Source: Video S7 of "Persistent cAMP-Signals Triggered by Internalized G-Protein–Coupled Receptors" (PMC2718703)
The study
The authors study signalling by the thyroid-stimulating hormone (TSH) receptor, a G-protein-coupled receptor, in mouse thyroid follicles and in single primary mouse thyroid cells. They ask how the location of receptor and hormone relates to cAMP signalling.

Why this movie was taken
It tests a treatment, hypertonic sucrose, reported in earlier work to interfere with clathrin-coated pit formation. Primary mouse thyroid cells were preincubated with 0.43 M sucrose for 10 min, then given 3 µg/ml TSH-Alexa594 for 20 min with sucrose still present, and rapidly washed with fresh medium before imaging. The single greyscale channel is TSH-Alexa594 fluorescence: bright signal marks the labelled hormone. Live TIRF microscopy was set to a high penetration depth, so it can show the plasma membrane and cytoplasm close to it; the cells are very thin in culture. Single panel, 12 frames, 10 s apart. No printed clock or scale bar; mouse genotype not stated for this movie. An untreated control was filmed separately.

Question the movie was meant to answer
In sucrose-treated cells, where is the labelled TSH, in what form, and does its distribution change over time?

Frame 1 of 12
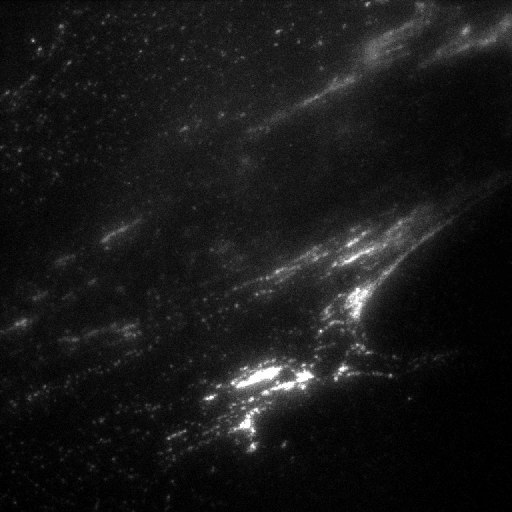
Thyroid cells sense TSH through a Gs-coupled receptor on their surface: hormone binding activates adenylyl cyclase, and the resulting cAMP drives hormone synthesis and secretion. In other work, the occupied receptor is then gathered into clathrin-coated pits and carried into endosomes. Hypertonic sucrose is known from other cells to disrupt the assembly of those pits, so this experiment asks whether TSH stays at the surface when that entry route is impaired.

After 20 min with hormone, TSH-Alexa594 is retained by the cells despite the wash, very unevenly. It is densest in patches and tapering streaks along the free margin and its thin extensions, while much of the spread cell body is dim and carries scattered fine puncta. The margin-hugging, elongated pattern fits hormone held on plasma membrane, probably concentrated where the membrane is folded or ruffled; the parallel streaks may follow underlying stress fibres or stretched membrane. Some could also be hormone stuck to the matrix.

The puncta are ambiguous: they could be receptor clusters, stalled pits or vesicles that escaped the block, because this deep TIRF field includes nearby cytoplasm. One frame cannot separate these; vesicles under transport should move over the coming frames, whereas surface-trapped hormone should largely stay put.

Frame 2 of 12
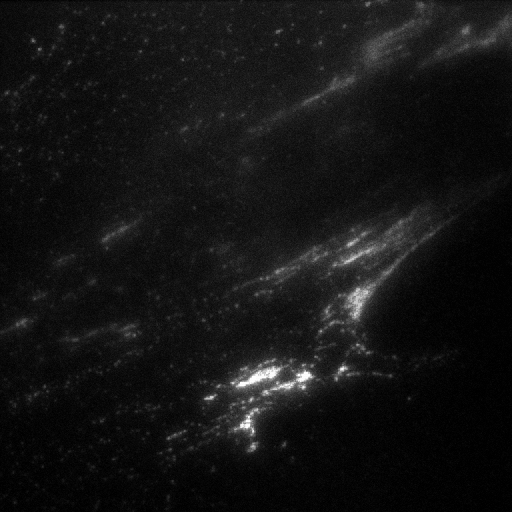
The cells hold their TSH in place over these 10 s. The margin patches, the parallel streaks, the thin extensions and most of the puncta I can match across the cell body occupy the same positions, and no new vesicles visibly leave the hormone-rich margin. Endosomes carried along microtubules typically travel at around a micrometre per second in bursts, so an actively transported population should have shifted visibly. The stillness favours hormone tethered at the plasma membrane, with the puncta probably being receptor clusters or stalled pits, although docked or resting endosomes could also sit still this long.

TSH-Alexa594 signal falls by about a quarter in streaks, patches, puncta and dim cell body alike, with no matching gain elsewhere. A loss this even is most simply optical, either a drop in illumination or quick early bleaching of the dye. Hormone dissociating or being taken up would probably drain some structures faster than others, so the dimming is not evidence of either. One interval cannot exclude slow or occasional internalization.

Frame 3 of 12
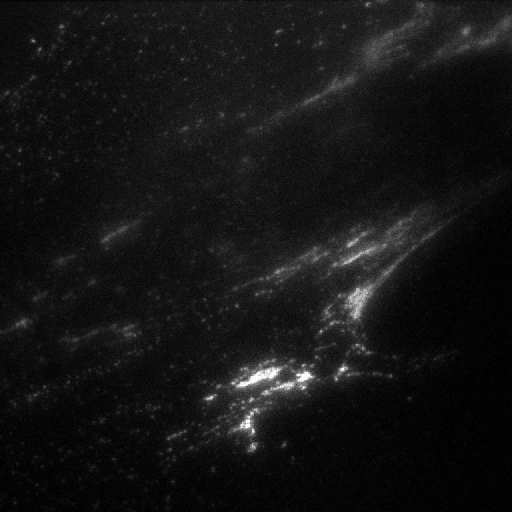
The cells still hold TSH where it was, now over 20 s. The margin patches, parallel streaks and beaded thin extensions keep their outlines, and I can follow no punctum travelling into the cell body. A few faint dots differ between frames, but no more than noise would explain.

The persistence also says something about receptor mobility. Freely diffusing GPCRs in other cells typically explore a micrometre or more in this time, which should blur a patch on flat membrane. The sharp patches therefore suggest that hormone-bound receptor is confined, or that they mark stable membrane folds whose shape persists even as receptors move within them. Hormone stuck to matrix would look the same.

If the wash medium lacked sucrose, the clathrin block could begin to reverse, since it is reversible in other cells, usually over minutes. No renewed uptake is visible yet. The TSH signal is as bright as 10 s earlier, so the loss in the first interval was a single step rather than steady bleaching, and no release of hormone is measurable now.

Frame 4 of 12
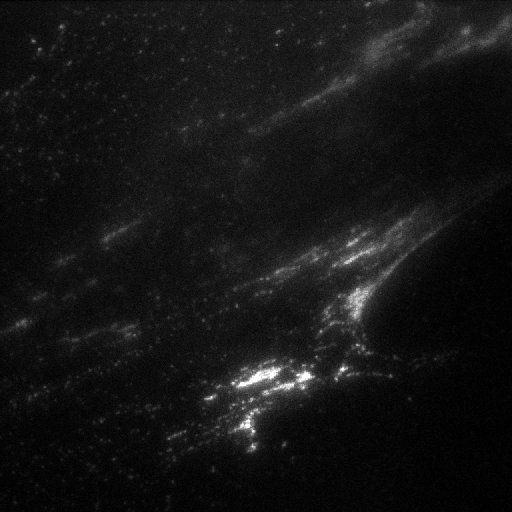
The cells keep TSH in the same places through 30 s, with no visible move from margin to interior. The margin patches, streaks and extensions hold their outlines, and the brighter puncta reappear at their earlier positions. Small differences among faint dots in the dim cell body stay within noise.

Many puncta, especially behind the lower margin, sit in rows parallel to the streaks and have kept that order. This suggests that one structure positions both, probably membrane ridges or underlying actin bundles, with receptor clusters strung along them. Endosomes waiting along cytoskeletal tracks could also line up, though none visibly runs along its row.

The puncta's persistence does not yet show that pits are stalled: in other cells, productive clathrin pits often last roughly 30 to 90 s before pinching off. Puncta that remain well beyond that would fit arrested pits or stable clusters better, although resting endosomes could persist too.

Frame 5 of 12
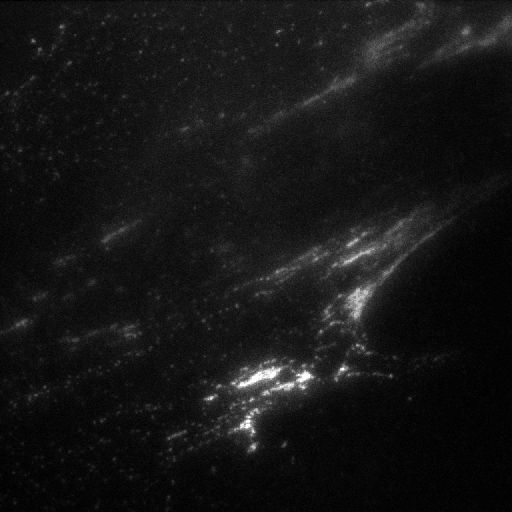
The cells still hold TSH in place at 40 s, with no visible inward traffic. The dense margin patches, the streaks leading into the concave edge and the beaded extension below it keep their positions and internal pattern. Slight differences in faint beads are no larger than earlier flicker.

The cell edge is just as steady, which bears on the sucrose. Hypertonic medium draws water out of cells, and if the wash restored normal osmolarity, water should re-enter within seconds to minutes. No spreading, retraction or smoothing of the streaks accompanies any such recovery here. Any volume change may have finished before imaging or occurred mainly in cell height, with adhesions pinning the margin. If the streaks are membrane folds, they are probably held by the cytoskeleton or adhesions rather than being loose slack left by shrinkage.

Stillness alone does not prove that clathrin is blocked, since sucrose also crowds the cytoplasm and could slow vesicle movement.

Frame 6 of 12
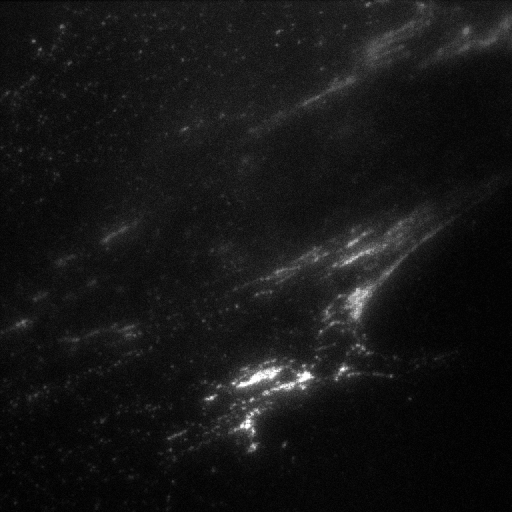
The cells keep TSH where it was through 50 s. The dense margin patches, the dark gap they enclose, the arc of beads beneath the concave edge and the thin extensions are all preserved, and no punctum can be followed inward. Some streaks and faint dots look slightly softer, but none has moved and the hormone signal around the puncta has not fallen, so a small focus change explains this better than bleaching or uptake.

Many of the brighter puncta have now persisted into the 30 to 90 s range typical of productive clathrin pits elsewhere, without a clear disappearance among those I can match. That leans slightly toward stable clusters or arrested pits, but it is still too short to decide.

Hormone staying in place is also what slow dissociation from a high-affinity receptor would give. If it is receptor-bound at the surface, it could still be activating Gs there, but this label reports hormone position, not cAMP.

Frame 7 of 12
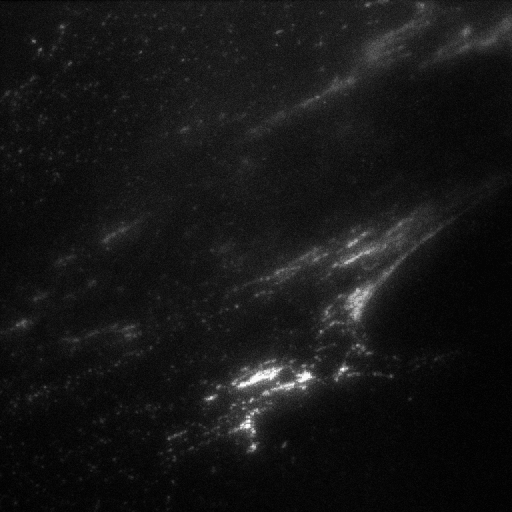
The cells still hold TSH in place at 60 s, with no visible inward traffic. The margin patches, the streaks, the arc beneath the concave edge and most of the brighter puncta can be matched one for one. The thin extension below that edge keeps the layout it has had since the first frame: two groups of beads with a hormone-poor stretch between them and a bright bead at the end. Fine detail softens slightly across the cells, as a small focus change would do.

These extensions are informative because they probably contain little room for endosomes, making hormone there the strongest candidate for surface TSH. In other cells, actin flow can carry receptor clusters rootward along filopodia at roughly tens of nanometres per second. A minute of such flow should displace the beads by a micrometre or so, and I see no consistent drift relative to the cell, although there is no scale bar. They are therefore more likely static retraction fibres or adhesive tethers than active filopodia, or hormone left on matrix.

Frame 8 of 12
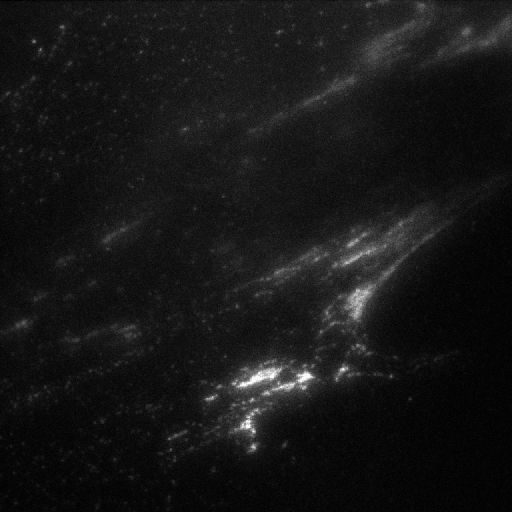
The cells still hold TSH in place at 70 s. The margin patches, the gap between them, the streaks and the arc beneath the concave edge all match, and the thin extension keeps its end bead and its gapped middle. Fine streaks and puncta are softer in all parts of the cells at once, while the light from their surroundings hardly falls, so this is mainly a loss of focus rather than of hormone.

Two routes by which uptake could hide in that softening look unlikely. Alexa594 is largely insensitive to pH across the endosomal range, so acidification should not quench it. Vesicles sinking out of the TIRF field would dim, but they should vanish one by one and leave holes in the patches, and the cells are thin enough for many to stay visible.

Endosomes in other cells also tend to fuse into fewer, larger, brighter structures over minutes. The puncta here show no merging or growth, which modestly favours surface clusters or arrested pits, though hypertonic crowding could also slow fusion.

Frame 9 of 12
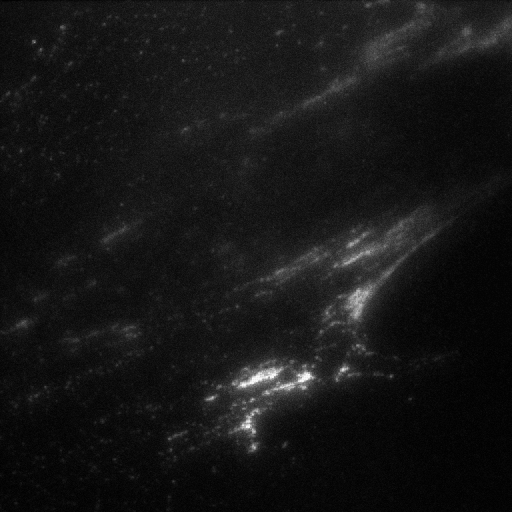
The cells still hold TSH in place at 80 s. The margin patches, streaks and arc beneath the concave edge match the previous frame, and no punctum can be followed inward. Focus softens a little more, but the thin extension keeps the same bead groups, gap and end bead it started with, so the gap is a lasting hormone-poor stretch and not a place where TSH is being lost.

The cells had 20 min with hormone before this window, so the pattern itself records longer-term uptake. In mouse thyroid cells without an endocytosis blocker, labelled TSH is already in vesicles and perinuclear tubules after 10 min [PMC5585343]. Here the dim interior holds only sparse, faint puncta and no bright central cluster, which fits uptake having been impaired throughout, more strongly than 80 s of stillness does. The limits are that a thicker nuclear region could lie above the TIRF field or outside this view, and that this movie alone cannot say how much untreated cells of the same batch would have taken up.

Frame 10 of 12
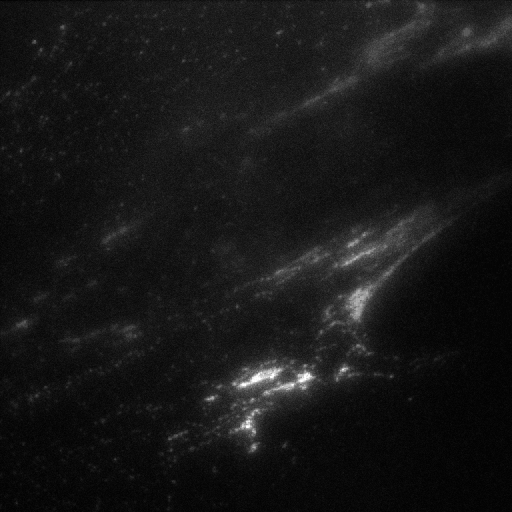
The cells still hold TSH in place at 90 s: the margin patches, streaks, arc and gapped extension match the previous frame, and nothing moves inward. Many of the brighter puncta, including the group in the dim cell body far from the free margin, have now lasted to the upper end of the usual lifetime of productive clathrin pits in other cells. If most were such pits, many should have vanished by now. Arrested pits, stable receptor clusters or resting endosomes fit better, though repeated pit formation at one hotspot could look the same at 10 s sampling.

The frames also bear on clathrin-independent entry. Macropinocytosis, which sucrose need not block, would probably show hormone-rimmed vacuoles leaving ruffled margin. The dark gap between the patches might suggest one, but it has neither moved nor closed, so it is more likely hormone-poor membrane between folds. Small clathrin-independent carriers could still go unnoticed.

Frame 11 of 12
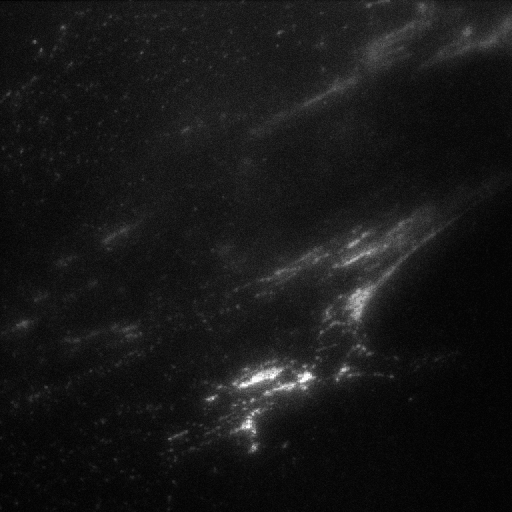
The cells still hold TSH in place at 100 s, with no punctum followed inward and the margin patches, arc and gapped extension all preserved. Several streaks and beads look slightly crisper than 10 s earlier, in widely separated parts of the cell at once and without shifting. A small focus change explains this better than receptors regrouping, and it supports focus as one cause of the softening noted earlier, rather than hormone leaving those sites.

Prolonged surface retention would not by itself mean prolonged signalling. For many GPCRs, kinases and arrestin can uncouple the occupied receptor from its G protein at the plasma membrane, before any endocytosis. Blocking entry could therefore leave TSH on receptors that still activate Gs, or on receptors already desensitized there. Its position looks the same either way, so only a cAMP measurement could distinguish them. Removing surface hormone with an acid wash would test how much is truly outside.

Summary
TSH binds a Gs-coupled receptor on thyroid cells and raises cAMP. In other systems, occupied receptors commonly enter through clathrin-coated pits and move into endosomes, a route that hypertonic sucrose is reported to disturb. At the first frame (0 s), after 20 min with hormone and a wash, the cells retain TSH-Alexa594 in dense patches and parallel streaks near the free margin, along thin extensions and in fine puncta over a dim body. From 0 to 100 s (frames 1–11; frame 12 is blank) this layout persists. Patches, streaks and about nine in ten of all but the faintest puncta stay in place; a few faint dots come and go, but no punctum could be followed inward. The signal falls by about a quarter everywhere in the first 10 s, most simply from illumination or quick early bleaching, and then stays within a few percent. Later softening, mainly after 50 s, is a focus change. The cell margin neither spreads nor retracts visibly. The stillness suggests TSH held mainly at the plasma membrane, probably on folds or confined receptor clusters, though matrix-bound hormone and resting endosomes remain possible.

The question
In these sucrose-treated cells, TSH lies mainly in margin patches, linear streaks and thin extensions, with sparser puncta across the body. Its distribution does not visibly change. Frame 1 shows the pattern, and frames 4, 6, 9 and 11 show it persisting to 100 s. The movie clearly answers form and stability over this window, but location only partly: deep TIRF cannot separate membrane from nearby cytoplasm, and no membrane marker is present. The untreated control (Video S8) looks different: its cells carry many bright, rounded puncta, and only about half remain in place after 100 s, with new ones appearing elsewhere. That supports sucrose having impaired uptake or vesicle movement, although each movie shows a single field. Attributing it to clathrin needs a more specific block. It does not show cAMP.

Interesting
First, streaks near the margin and within the body share an orientation, and some puncta lie in rows along it. Actin bundles, adhesions or membrane ridges may organize hormone-bound receptor. The alignment is clear; its cause is a guess. Co-imaging actin, paxillin and a membrane dye, then disrupting actin, would test it.

Second, many brighter puncta last through 90–100 s, long for ordinary pits, which average about 60 s in fibroblasts, where flat plaques average over 4 min [PMC2731173]. They could be arrested pits, flat clathrin plaques, receptor clusters or resting endosomes. I am fairly confident of their persistence, not their identity. Faster two-colour imaging with AP2 or clathrin, plus an acid wash, would distinguish them.

Third, TSH is much denser near parts of the margin than over most of the body. This could reflect receptor enrichment, extra folded membrane or matrix binding. The unevenness is certain, receptor enrichment only possible. Membrane-dye normalization, excess unlabelled TSH and receptor-deficient cells would separate these, and a local cAMP sensor could test whether it matters.

